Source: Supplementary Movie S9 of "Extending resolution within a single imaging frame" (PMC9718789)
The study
The authors present Mean-Shift Super Resolution (MSSR), an algorithm that sharpens fluorescence images beyond the diffraction limit from single frames (sf-MSSR) or from image stacks (t-MSSR), and try it on many kinds of sample.

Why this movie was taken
It belongs to a live-imaging example of acrosomal exocytosis, the secretory event in the sperm head, in CD1 mouse sperm incubated in capacitating medium and fixed in place on concanavalin A-coated coverslips. Magenta is FM4-64, a dye that fluoresces when bound to membranes; green is SiR-actin, which reports F-actin. Bursts of 100 images were taken about every 30 s for 20 min. This file is one burst, labelled t13 (apparently a later time point; Movie S8 is the matching burst at t0), with each frame processed singly by sf-MSSR. It is a single two-colour panel of a small region. The printed clock runs from 429.03 to 432.00 s, about 0.03 s per frame. Scale bar 1 µm.

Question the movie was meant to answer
How are the membrane and F-actin signals arranged at this time point, and do they change from frame to frame within about 3 s?

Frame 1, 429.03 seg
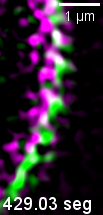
A mouse sperm carries one large secretory vesicle, the acrosome, flattened over the nucleus beneath the plasma membrane. During capacitation F-actin is known to build up; in the head it is thought to help hold the outer acrosomal and plasma membranes apart, then to be remodelled when calcium rises and SNAREs fuse the two membranes. In mouse sperm, acrosome loss goes with a rise of FM4-64 in the head (PMC11560130), as the inner acrosomal membrane becomes the new limiting membrane (PMC8708559). This region is the convex edge of the head, its lower end facing the hooked tip. In this cell's t0 burst it held one faint membrane line, just outside the F-actin.

About seven minutes on, the edge is many-fold brighter in FM4-64, so exocytosis has probably already exposed new membrane. The strongest membrane now lies inside the actin, toward the head's interior. SiR-actin lies beside it, with overlap at several spots, as a more continuous strand at the lower end. A weaker, broken FM4-64 layer lies about 0.3 µm outside the actin, where remnants of the plasma membrane or shed vesicles would be expected. Individual patches and the short actin side branch may be noise beaded by single-frame MSSR.

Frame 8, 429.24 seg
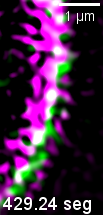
The sperm keeps the same layered arrangement over these 0.2 s: the strong FM4-64-bound membrane lies inside the F-actin, with a seam of overlap between them, and weaker membrane patches lie about 0.3 µm outside it. That order persists, so it probably reflects real organisation, with actin running between two membrane layers along the lower half of the edge.

The finer pattern does not persist. Membrane patches merge, split and reappear elsewhere between frames 0.03 s apart, and the actin strand breaks into pieces. Actin filaments typically elongate by at most tens of nanometres in that time, so remodelling is unlikely to explain this; photon noise sharpened by single-frame MSSR is more likely, perhaps with some dye diffusion. The membrane signal rises by about half within the first 0.06 s and then levels off, while actin does not change. Fusion could add membrane, but a step confined to the opening frames is more likely an acquisition or display effect, so it is not evidence of exocytosis.

This weakens my earlier caution only for the layers: individual patches still should not be read as fusion sites, nor the actin side branch as a stable structure.

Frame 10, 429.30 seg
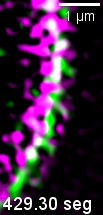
The sperm shows no resolvable secretory or cytoskeletal event over these 0.06 s. FM4-64-bound membrane still forms the broader layer inside the F-actin, with overlap at the seam, so the arrangement outlasts the flicker. Actin at the lower end separates into spots and then reads as a strand again, too briefly to count as disassembly and regrowth.

The membrane layer briefly outlines loops around dark gaps about 0.2 µm wide, which could pass for fusion pores or vesicles. One loop near the lower end gives way to separate round patches within two frames. Pores can flicker this fast in other secretory cells, but here similar gaps come and go along the whole band, so sharpened noise remains the likelier cause.

A fixed offset between the two channels cannot explain the layering. In the t0 burst of this cell the membrane line lay about 0.1–0.2 µm outside the actin, whereas the strong membrane now lies about 0.1 µm inside it, and a weaker layer still lies outside. New membrane on the inner side of a cortical actin layer fits that change better.

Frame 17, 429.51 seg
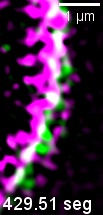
The sperm holds the same membrane and F-actin arrangement for another 0.2 s, with no sign of fusion or actin remodelling. FM4-64-bound membrane keeps its course and width, and F-actin still lies mostly along the same flank. The membrane now sends short projections away from the actin, like teeth on a comb. These could suggest vesiculating membrane, but they change position and number between neighbouring frames, so they are probably flicker.

At the lower end, a membrane-poor gap about 0.25 µm wide recurs in nearly the same place while its rim opens, closes and changes shape. That recurrence makes it a better candidate for real structure than the earlier loops, though it could simply be unlabelled space beside the band, and it does not identify a fusion pore.

One correction: F-actin at this end is not reliably free of membrane dye, because the two now overlap there, with actin spots alongside.

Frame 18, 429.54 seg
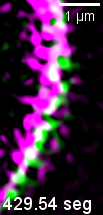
The sperm keeps its membrane and F-actin layering across this single 0.03 s step, while the finer pattern is redrawn along the whole band. Toward the lower end, two rounded F-actin spots give way to a bent strand beside the overlap seam, with a separate patch below. Real filaments would have to rearrange over roughly 0.2 µm, or several µm per second, well beyond typical actin polymerization, so sharpened noise remains the better explanation. FM4-64 molecules can probably diffuse a few tenths of a micrometre through membrane in this time, but diffusion alone would tend to even out dye density rather than create new, sharply bounded patches.

In the upper band, small membrane-poor gaps now contain some SiR-actin signal. F-actin lining fusion openings would be an attractive reading, but these gaps were not there one frame earlier.

One correction: the recurring gap at the lower end is no longer recognisable, which weakens the case that it was a real structure.

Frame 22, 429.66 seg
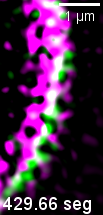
The sperm shows no fusion step or lasting actin change over these 0.12 s. FM4-64-bound membrane keeps its course and F-actin stays mostly along its usual flank, with the overlap seam between them. In other studies of sperm, FM4-64 gain during acrosomal exocytosis typically develops over seconds to minutes, so an interval this short is better suited to sampling the cell's state than following its secretion.

At the lower end, the membrane layer appears broken at 429.60, then continuous again. By 429.66 it surrounds a round, membrane-poor gap about 0.25 µm wide, the size one might expect of an opening between hybrid vesicles. That gap was not recognisable one frame earlier, so sharpened noise remains likelier than a pore.

One correction: the layering is a strong tendency rather than a strict order, because SiR-actin patches appear briefly on the membrane side at 429.63 and largely fade by 429.66, too quickly to suggest stable filaments there.

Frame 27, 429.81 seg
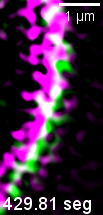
The sperm keeps its membrane and F-actin layering over these 0.15 s, with no lasting sign of fusion or actin remodelling. The round membrane-poor gap is gone one frame later, at 429.69, much too brief to support an opening between hybrid vesicles. F-actin in the lower half joins into a nearly continuous strand at 429.72, separates into patches by 429.78, and partly rejoins by 429.81. SiR-actin is built on jasplakinolide, which binds along filaments and tends to stabilise them, making such rapid breakage and repair still less likely.

FM4-64-bound membrane again carries comb-like projections toward the head's interior, and their positions keep changing, so they do not show vesiculation. The dimmer patches on the medium side of the actin are steadier than they look. Averaged over these frames they form a separate layer about 0.3 µm outside the actin in the lower half, roughly twice as bright as the gap beside it. This is where the plasma membrane lay before the dye rose, so plasma membrane remnants or shed vesicles held near the head are likely; in cryo-EM such vesicle shrouds stay with reacted sperm (PMC8708559).

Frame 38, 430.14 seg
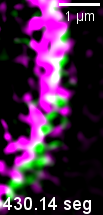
The sperm shows no lasting fusion or actin change over these 0.33 s. Strong FM4-64-bound membrane stays inside the SiR-actin with a shared seam, a weaker membrane layer stays outside it in the lower half, and the band holds its course, as expected of a head fixed to concanavalin A.

F-actin now often resolves into rounded spots roughly 0.4 µm apart beside the membrane. A repeating actin scaffold is tempting, since F-actin in the mouse sperm midpiece is known to form a double helix (PMC11560130). But the spots change spacing and position, and the lower ones give way to a continuous strand at 429.99 before breaking up again. Spots about 0.2 µm wide are also close to what optics and MSSR would impose on a noisy but continuous layer.

A complete ring near the lower end at 429.93, partly actin-rich, resembles an actin-coated fusion opening, yet it is gone by 429.99. Membrane projections also thin out along the middle of the band by 430.14, further weakening a vesiculation reading.

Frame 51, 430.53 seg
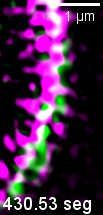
The sperm shows no fusion step or lasting actin change over these 0.39 s, but one regional difference survives the flicker. Toward the lower end, SiR-actin repeatedly extends clear of the FM4-64-bound membrane as strands or spots, whereas in the upper band it more often coincides with membrane dye. Over this burst about a third of the lower actin signal lies clear of membrane, against under a fifth of the upper. Sparser or better separated membrane is the likelier cause, because the densest actin is not at the lower end but beside the seam in the upper half. In the lower half the weaker outer membrane layer is resolved about 0.3 µm beyond the actin, leaving a membrane-poor strip where actin shows alone. A tilted edge could merge the layers higher up.

Several membrane-poor gaps line the lower band at 430.20, but that pattern is lost by 430.26. Actin spots inside or beside such gaps, as at 430.53, are equally short-lived, so they do not support actin-lined fusion openings.

One correction: the membrane projections are prominent again at 430.53, so their thinning at 430.14 was itself flicker and says nothing about vesiculation.

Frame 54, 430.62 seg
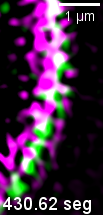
The sperm shows no fusion step or net actin change over these 0.09 s. At the lowest visible part of the band, SiR-actin stays concentrated within about 0.1 µm of the same place in all four frames, while its outline and overlap with FM4-64 vary. The actin layer is beaded along its whole length, so a spot falls this close to a given point in nearly half of frames; four in a row suggests a brief local concentration but does not prove one. F-actin beside the seam in the upper half is at least as strong. Any role in restraining or assisting secretion is unknown.

Just above the lowest patch, F-actin diverges from the membrane at 430.56, reads as a two-legged fork at 430.59 and becomes compact pieces by 430.62. Arp2/3 can make branched actin, but single branches are far below this scale and would not vanish so fast.

A dim FM4-64 strand now borders the outer side of the lower actin. In single frames it is broken into spots and loops, but these keep to one line about 0.3 µm from the actin. They therefore probably belong to a real membrane layer, with actin lying between it and the stronger inner membrane.

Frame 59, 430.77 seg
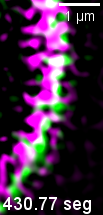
The sperm shows no fusion step or net actin change over these 0.15 s, and FM4-64-bound membrane and F-actin keep their layering. The lowest F-actin patch recurs near the same place in every frame, compact and round at 430.68, more strand-like by 430.77. A local concentration lasting a few tenths of a second is plausible, but the patch is not the strongest actin along the band, and its changing outline is still best read as noise.

Just above it, a label-poor gap about 0.25 µm wide lies beside the seam from 430.65 to 430.71, partly rimmed by actin, and fills by 430.74. Its position and rim shift each frame, and it lies in the membrane-poor strip between the inner and outer membrane layers, so it is not good evidence for a fusion opening.

The outer FM4-64 strand breaks into spots again by 430.65, yet the spots stay on the same line, about 0.3 µm outside the actin. Frame-to-frame beading is expected of a weak layer sharpened singly, so the breaks do not count against actin lying between two membranes. On the opposite flank, a weak SiR-actin spot recurs in mid-band, almost vanishing at 430.71; some sparse actin there is possible but unproven.

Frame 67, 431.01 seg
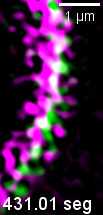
The sperm shows no fusion step or net actin change over these 0.24 s; FM4-64-bound membrane and F-actin keep their layering and shared seam. The strongest F-actin lies beside the seam in the upper half, within about 0.1 µm of one place in most frames and roughly half again as bright as the typical band, so actin is probably denser there. The lowest patch also returns, faint and spread at 430.86 but compact again at 430.98, though on average it is hardly brighter than the rest of the layer.

Just above it, at 430.80, SiR-actin rings a small FM4-64 spot, much like an actin-coated vesicle. In other secretory cells, actin coats on fused vesicles usually last for seconds or longer, whereas this ring is lost by 430.86, so a chance alignment of noise is likelier. The elongated membrane loop on the inner flank at 431.01 is similarly unproven as a hybrid vesicle, since its outline was different at 430.98.

The bright FM4-64 patch beyond the actin at 431.01 lies on the outer membrane layer, which persists throughout this interval about 0.3 µm from the actin.

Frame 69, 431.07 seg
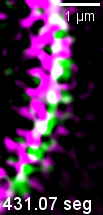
The sperm shows no fusion step or net actin change over these 0.06 s, and its membrane and F-actin layering holds. The elongated FM4-64 loop on the inner flank breaks into separate patches at 431.04, then becomes short projections continuous with the band at 431.07. A hybrid vesicle could detach, but would be unlikely to fragment and rejoin within two frames, so sharpened noise is the better reading.

One F-actin concentration is steadier. In the upper half, SiR-actin stays beside the overlap seam within about 0.1 µm of one place, about half again as bright as the rest of the layer. The lowest patch is spread out at 431.04 and fuller at 431.07, but no brighter than the typical band, so it marks no clear enrichment here.

The strong membrane patch beyond the actin dims and shifts slightly. It flickers along the weaker outer membrane layer, which keeps its distance from the actin. At the upper concentration F-actin extends well clear of the inner membrane, so that site is an exception to the closer overlap elsewhere in the upper band.

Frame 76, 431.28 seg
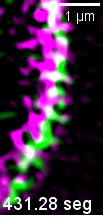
The sperm shows no fusion step or net actin change over these 0.21 s, and the FM4-64-bound membrane keeps its layering with F-actin, including the weaker layer outside the actin. The upper F-actin concentration still recurs within about 0.2 µm of its place, broken up at 431.19 but compact again by 431.25, and remains the strongest actin along the band. The lowest patch also returns, but little brighter than the rest of the layer. Actin is therefore probably locally denser at the upper site, while more general patchiness of the cortex is not established.

In the upper membrane layer, a small membrane-poor gap appears in roughly the same region throughout, which makes it tempting as a fusion opening. However, it jumps about 0.3 µm between 431.22 and 431.25 and switches from SiR-actin-filled to empty. Actin could hardly fill and leave a pore in 0.03 s, and gaps are common enough here that a nearby one is expected by chance.

Lower down, an actin strand hooks beneath another gap at 431.28; as this shape is new in that frame, it does not show actin gathering around an opening.

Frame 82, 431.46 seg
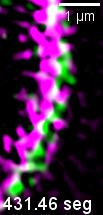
The sperm shows no fusion step or net actin change over these 0.18 s, and FM4-64-bound membrane and F-actin keep their layering. The actin hook straightens out by 431.31, so it was not gathering around an opening. The membrane-poor gap beside it narrows around a little SiR-actin at 431.31, lengthens at 431.34 and is lost by 431.37. Another at 431.40 lies higher and is gone one frame later. A fusion opening should not shrink, stretch and relocate on this timescale.

Both F-actin concentrations return, and both are bright for the band in this interval. The lowest is compact in most frames and spread thin at 431.43. The upper stays beside the seam and wanders by up to about 0.2 µm.

At 431.46 the outer membrane layer is at its clearest so far, a nearly continuous FM4-64 line about 0.3 µm outside the lower actin. This is the best single-frame view of F-actin lying between two membrane layers. Much fainter strands scattered farther out differ from it: they follow no line, and if that space lies outside the cell they show that sharpened background alone can mimic membrane tubules.

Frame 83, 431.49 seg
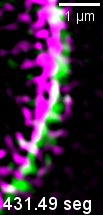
The sperm shows no fusion step or net actin change across this 0.03 s step, although the lower band is redrawn. A broad FM4-64-bound sheet there gives way to separate prongs, and an F-actin strand about 0.3 µm long now bridges the break. Shedding of hybrid vesicles during exocytosis could leave membrane-poor stretches with actin exposed, but that loss should persist, whereas earlier breaks in this layer closed within a frame or two. Sharpened noise remains likelier.

Both F-actin concentrations survive the step. The upper one stays in place and loses a short extension, while the lowest shifts by roughly 0.15 µm, slightly more than its usual wander. In mid-band, SiR-actin and FM4-64 now coincide along a nearly continuous seam, consistent with the two layers lying closer than this method can separate, though it does not show attachment.

The outer membrane layer falls to about half its brightness and breaks up, but what remains keeps its place about 0.3 µm from the actin, so this is flicker rather than membrane loss. The fainter strands farther out have mostly vanished, which supports reading those as background rather than membrane tubules.

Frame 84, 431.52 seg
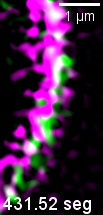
The sperm shows no fusion step or net actin change across this 0.03 s step, and FM4-64-bound membrane keeps its layering with F-actin. On the upper membrane flank, patches that were mostly separate now join into branches enclosing an elongated gap. This resembles a vesiculating membrane network, but earlier loops of this kind broke up within a frame or two, so sharpened noise remains likelier.

In mid-band, SiR-actin now fills a small gap rimmed by membrane, about 0.2 µm from where an empty one lay a frame earlier. An actin-plugged fusion opening would have to move and fill within 0.03 s, which is implausible.

The lower F-actin bridge gives way to a dim rounded spot beside the band, so it did not mark lasting membrane loss. The upper actin concentration splits in two but stays beside the seam. The lowest patch thins into a bent strand, so actin may be locally denser there, but a compact cluster is not established.

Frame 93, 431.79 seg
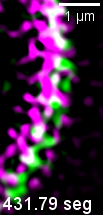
The sperm shows no fusion step or net actin change over these 0.27 s, and FM4-64-bound membrane and F-actin keep their layering, with the weaker membrane layer still about 0.3 µm outside the lower actin. The upper F-actin concentration stays within about 0.2 µm of its place and is the strongest along the band, which again favours locally dense actin whose fine shape is unresolved. The lowest is compact at 431.55 and 431.61, splits or bends by 431.73, then broadens at 431.79; it is bright in this interval but too scattered to show a fixed site.

In the lower half, an actin ring about 0.25 µm wide at 431.70 resembles a coated fusion opening, but it is lost by 431.73. It lies in the membrane-poor strip between the two membrane layers, so sharpened noise is likelier. Gaps in the upper membrane layer also change size, place and actin content; the empty oval at 431.79 deserves no more weight.

One correction: the mid-band actin spot on the inner membrane flank may not be pure noise, since weak signal recurs nearby until 431.67, though sparse real actin remains unproven.

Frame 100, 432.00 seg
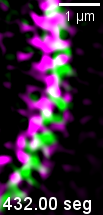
The sperm ends the burst with no visible fusion step or net actin change over these last 0.21 s, and FM4-64-bound membrane and F-actin keep their layering. The empty oval in the upper membrane is not a lasting opening: its surroundings are redrawn around a longer, partly actin-filled gap at 431.82 and broken up by 431.85. At 431.97 a membrane strand runs beside the band, joined to it by rungs, much like a vesiculating network, but only separate prongs remain one frame later.

The upper F-actin concentration recurs, dim and split at 431.94 but strong again by 432.00. The lowest is less constant, flanking membrane as two spots at 431.91 and spread thin at the end, so it marks no clear enrichment.

Across 3 s, then, this cell shows a stable coarse arrangement beneath changing fine detail: strong membrane inside the F-actin and a weaker membrane layer about 0.3 µm outside it. Membrane dye does not rise after the opening frames and ends about a tenth below its mid-burst level. As the t0 burst had only the outer membrane line, exocytosis at this edge had probably already happened. How the membranes fused, and whether all of the acrosome has been released, cannot be read from this burst.

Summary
A mouse sperm's acrosome lies over the nucleus beneath the plasma membrane. In other work, calcium and SNAREs drive fusion of the outer acrosomal and plasma membranes, while F-actin may first keep them apart and later be remodelled. Fusion exposes membrane that takes up FM4-64, and acrosome loss goes with dye gain in the head (PMC11560130).

From 429.03 to 432.00 s the convex edge of this head shows no resolvable fusion step, sustained dye gain or net F-actin change. FM4-64 is low only in the opening frames and ends about a tenth below its mid-burst level. Three layers persist: strong FM4-64-bound membrane on the inner side, SiR-actin whose ridge lies about 0.1 µm farther out, and, in the lower half, a weaker membrane layer about 0.3 µm outside the actin. Single frames break these layers into patches, gaps, rings and projections resembling pores or vesicles, such as the round gap at 429.66, which vanish within a few frames. The membrane pattern shows almost no memory from one frame to the next, as sharpened photon noise would give. Actin fluctuations show a weak memory, fading within about 0.3 s, which could be dye behaviour or slight real change.

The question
The movie answers the arrangement part well. At 429.03, 430.62, 431.46 and 432.00 the strong membrane lies inside the actin with an overlapping seam, and 431.46 shows the outer layer most clearly. This does not change within 3 s. A fixed channel offset cannot explain it: in the t0 burst of the same region the only membrane line lay outside the actin. In the matching time series that outer line persists while a strong inner layer is added some four minutes before this burst. Exocytosis at this edge had therefore probably already occurred, with the inner layer mainly inner acrosomal membrane. The fine pattern changes in nearly every frame, as from 431.49 to 431.52, and is mostly not evidence of motion. No acrosomal-content marker confirms release.

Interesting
First, F-actin lies between two membranes. Confidence is high for the outer layer, which appears in all 100 frames when averaged along the lower edge, and moderate for its identity. It could be fenestrated plasma membrane or shed vesicles, since vesicle shrouds stay with reacted sperm (PMC8708559). Correlative electron microscopy with a content marker could decide.

Second, one F-actin concentration beside the seam in the upper half recurs through the whole burst, about 45% brighter than the typical band. The lowest patch (430.53–430.77, 431.46) is no brighter on average than its neighbours. Confidence is high for the upper enrichment and low for function. It could mark dense cortex or a site resisting membrane loss; latrunculin and following it between bursts would test this.

Third, F-actin remains strong after the dye rise, and in the time series fades only in later minutes. Actin is thought to be dispersed before the acrosome reaction (PMC10707520), so some may outlast membrane fusion here. Confidence is low, because bleaching or SiR-actin stabilising filaments could mislead; an unreacted cell imaged identically would be the control.

